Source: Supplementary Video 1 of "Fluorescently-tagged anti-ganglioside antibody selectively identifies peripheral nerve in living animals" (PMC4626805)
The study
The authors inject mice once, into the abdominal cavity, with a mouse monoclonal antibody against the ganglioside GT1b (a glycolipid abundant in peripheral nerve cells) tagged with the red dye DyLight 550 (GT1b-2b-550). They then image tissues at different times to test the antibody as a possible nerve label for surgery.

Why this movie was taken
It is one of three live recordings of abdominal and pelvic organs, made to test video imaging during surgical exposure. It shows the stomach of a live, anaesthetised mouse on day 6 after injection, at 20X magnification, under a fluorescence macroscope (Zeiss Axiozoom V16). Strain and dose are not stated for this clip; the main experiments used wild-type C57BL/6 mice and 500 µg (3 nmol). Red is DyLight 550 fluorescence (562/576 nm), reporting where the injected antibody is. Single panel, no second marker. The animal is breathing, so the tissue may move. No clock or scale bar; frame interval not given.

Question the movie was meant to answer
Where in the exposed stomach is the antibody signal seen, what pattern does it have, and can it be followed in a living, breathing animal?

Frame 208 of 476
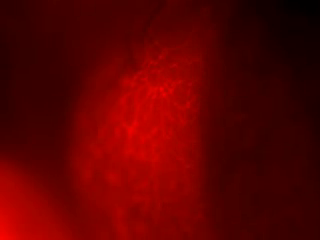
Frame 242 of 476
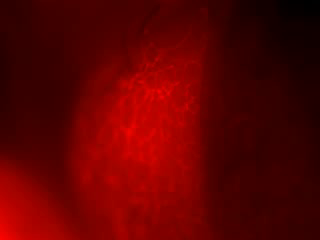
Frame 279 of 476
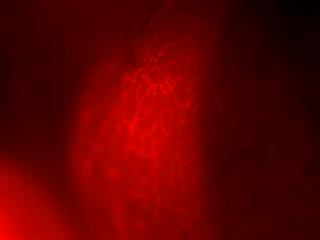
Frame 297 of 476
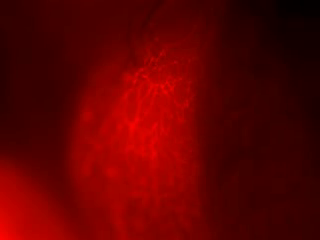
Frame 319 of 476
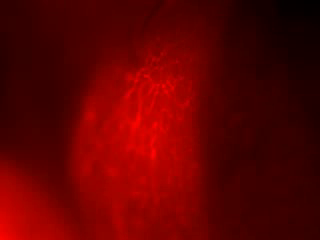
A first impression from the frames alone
Wall surface turns beneath an almost fixed outline. Seen: the outline and free margin stay near the same place while surface marks move across them. A round bright spot appears at the far edge around frames 257-297, then moves inward and toward the narrow end by 372-473. The branching strand also moves toward the free margin, more than the mesh does. A thin strand along the free margin at the tip, clear at frames 1-119, is weak or gone after about 297. Inference: marks entering at one edge while others are lost at the opposite edge are what a roll about the long axis would give, more specifically than a focus change or a plain slide. My eye also finds the crosswise gap between mesh and branching strand narrower late than early. This conflicts with the 'about a tenth wider' in Note 20, so that figure depends on the landmarks and should be remeasured. Slow change in gastric tone or filling could drive the roll, as could settling after exposure.

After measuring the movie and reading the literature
Stomach wall slides and narrows beneath fixed outline
In one recording of an anaesthetised mouse, all 63 reliably tracked patches of the visible stomach wall moved along the organ while its outline hardly moved, and the wall also turned slightly and looked narrower, which a simple roll about the long axis does not explain.

The first reader saw stomach wall marks move while the outline stayed put, and inferred a roll about the long axis. The movement is real; that roll is not what the pixels show. The cause cannot be tested here: there is no depth, clock, held stomach or second stomach movie.

I dropped breath blurs and repeats and followed marks through 103 resting images. The free margin stays within about 2-4 px and the mid far edge within about 8 px. Between frames 121 and 471, 63 of 63 reliably tracked patches move toward the narrow end, by 20 px on average, and 61 of 63 move more along the organ than across it. The far-edge spot is indistinguishable from the flank before frame 121, then brightens and goes from 7 to 19 px inside the edge. Focus contributes, as another mark nearer the narrow end also sharpens. The tip strand blurs by frames 208-230 and is gone by about 257; the slide alone takes its bright end out of the picture. The mesh-to-strand gap does narrow (29.6 to 25.3 px).

An organ-sized roll about the long axis should carry marks crosswise in one direction. Beside the free margin, 8 of 8 patches at the narrow end move toward it and 3 of 3 lower down move away (18 of 18 before filtering). Adding such a roll to a slide does not improve the fit; an affine change does (cross-validated 6.8 against 2.9 px). The wall turns 6.8 degrees, narrows to about 0.85 and loses about 18% of apparent area, mostly after frame 297. Of same-row pairs, 59 of 61 come closer.

Two results go against a firm choice of cause. A roll with a free, oblique axis plus slide and in-plane turn fits nearly as well (3.06 against 2.63 px in-sample), though only as a large sloping sheet, with radius far beyond the organ's half width; tilt and foreshortening therefore stay open. And deep breaths do not ratchet the wall: the 13 steps spanning them sum to +3.2 px, the 89 others to -25.4. Dark tissue beyond the margin moves the same way, 73 of 73 patches, median 7 px, favouring slow repositioning of the neighbourhood. Added gastric tone or emptying remains possible. Intestine and bladder show no comparable narrowing but are shorter movies of other organs.

All seven figures, the supplement and the text passages read do not describe it. Slow gastric area change and the distorting effect of viewing angle on strain are known. I regard this as ordinary motion of an exposed soft organ. The practical point: a steady outline does not mean the labelled nerves are still.

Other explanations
1. Rigid roll about the long axis on an organ-sized cylinder (first reader). For: a spot gained, a strand lost; far edge sharpens, tip blurs. Against: 61 of 63 patches move mainly lengthwise; crosswise motion beside the free margin is toward it in 8 of 8 patches at the narrow end and away in 3 of 3 lower down (18 of 18 unfiltered); adding such a roll to a slide does not help (cross-validated 6.77->6.83 px). As sole cause 5%.
2. Tilt or roll about an oblique axis. Tested after the first draft, and partly against my reading: a cylinder with free axis, size and centre plus slide gives 4.39 px, and with in-plane rotation 3.06 px, near the affine 2.63 px (all in-sample). The fits run to the parameter limits (axis at 150 px, radius 193-356 px against a half width of about 64), so they describe a sloping sheet tilting, not the organ rolling within its outline. Not excluded: 50% as a component.
3. Local crosswise shortening or pleat in mid-length. For: late gap 27->16 px and a bright lengthwise strand there by about frame 319. Against: one pair, and foreshortening would look the same. 25-30%.
4. Focus change alone. Against: 20 px directional motion. It does help the spot appear and the strand fade. Under 3% alone.
5. Plain slide. Against: residual 6.7 px. Under 3%.
6. Repeats, zoom or bleaching. Repeats removed; outline fixed; brightness rises. Under 2%.

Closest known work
Nearest: PMC5900429 (passages opened), a review of video strain mapping of gut including rat stomach by surface marks; it warns that surface curvature and viewing angle distort strain. Same: tracked marks and area strain, and the warning applies here. Differs: largely isolated preparations, carbon marks; passages read do not describe this slide beneath a fixed outline.
PMC11427095 (passages opened): MRI surface mapping in humans and anaesthetised rats, with tonic contraction read from regional surface area. Same: slow gastric wall area change. Differs: 3D, so shortening is separable from tilt; organ not exposed.
PMC7187339 and PMC6037484 (not opened, search listings): breathing and peristaltic motion in intravital imaging.
Left as new: only the measured combination in this one movie.

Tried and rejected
Rigid roll, slide, rotation, similarity, roll added to rotation or affine, and quadratic models; quadratic gained almost nothing (2.86->2.80 px cross-validated). Breath-step ratchet tested and not found. Free-axis roll tested: fits fairly well only with unrealistic radius and axis. First edge finder (steepest gradient) jumped between features; replaced by half-height edges. Far edge at y=210 jumps and was not used. Phase correlation on the dark tissue had error about 0.6, so it was replaced by patch tracking with return check. Lower-right single landmark returned with 4.5 px error and was not relied on.

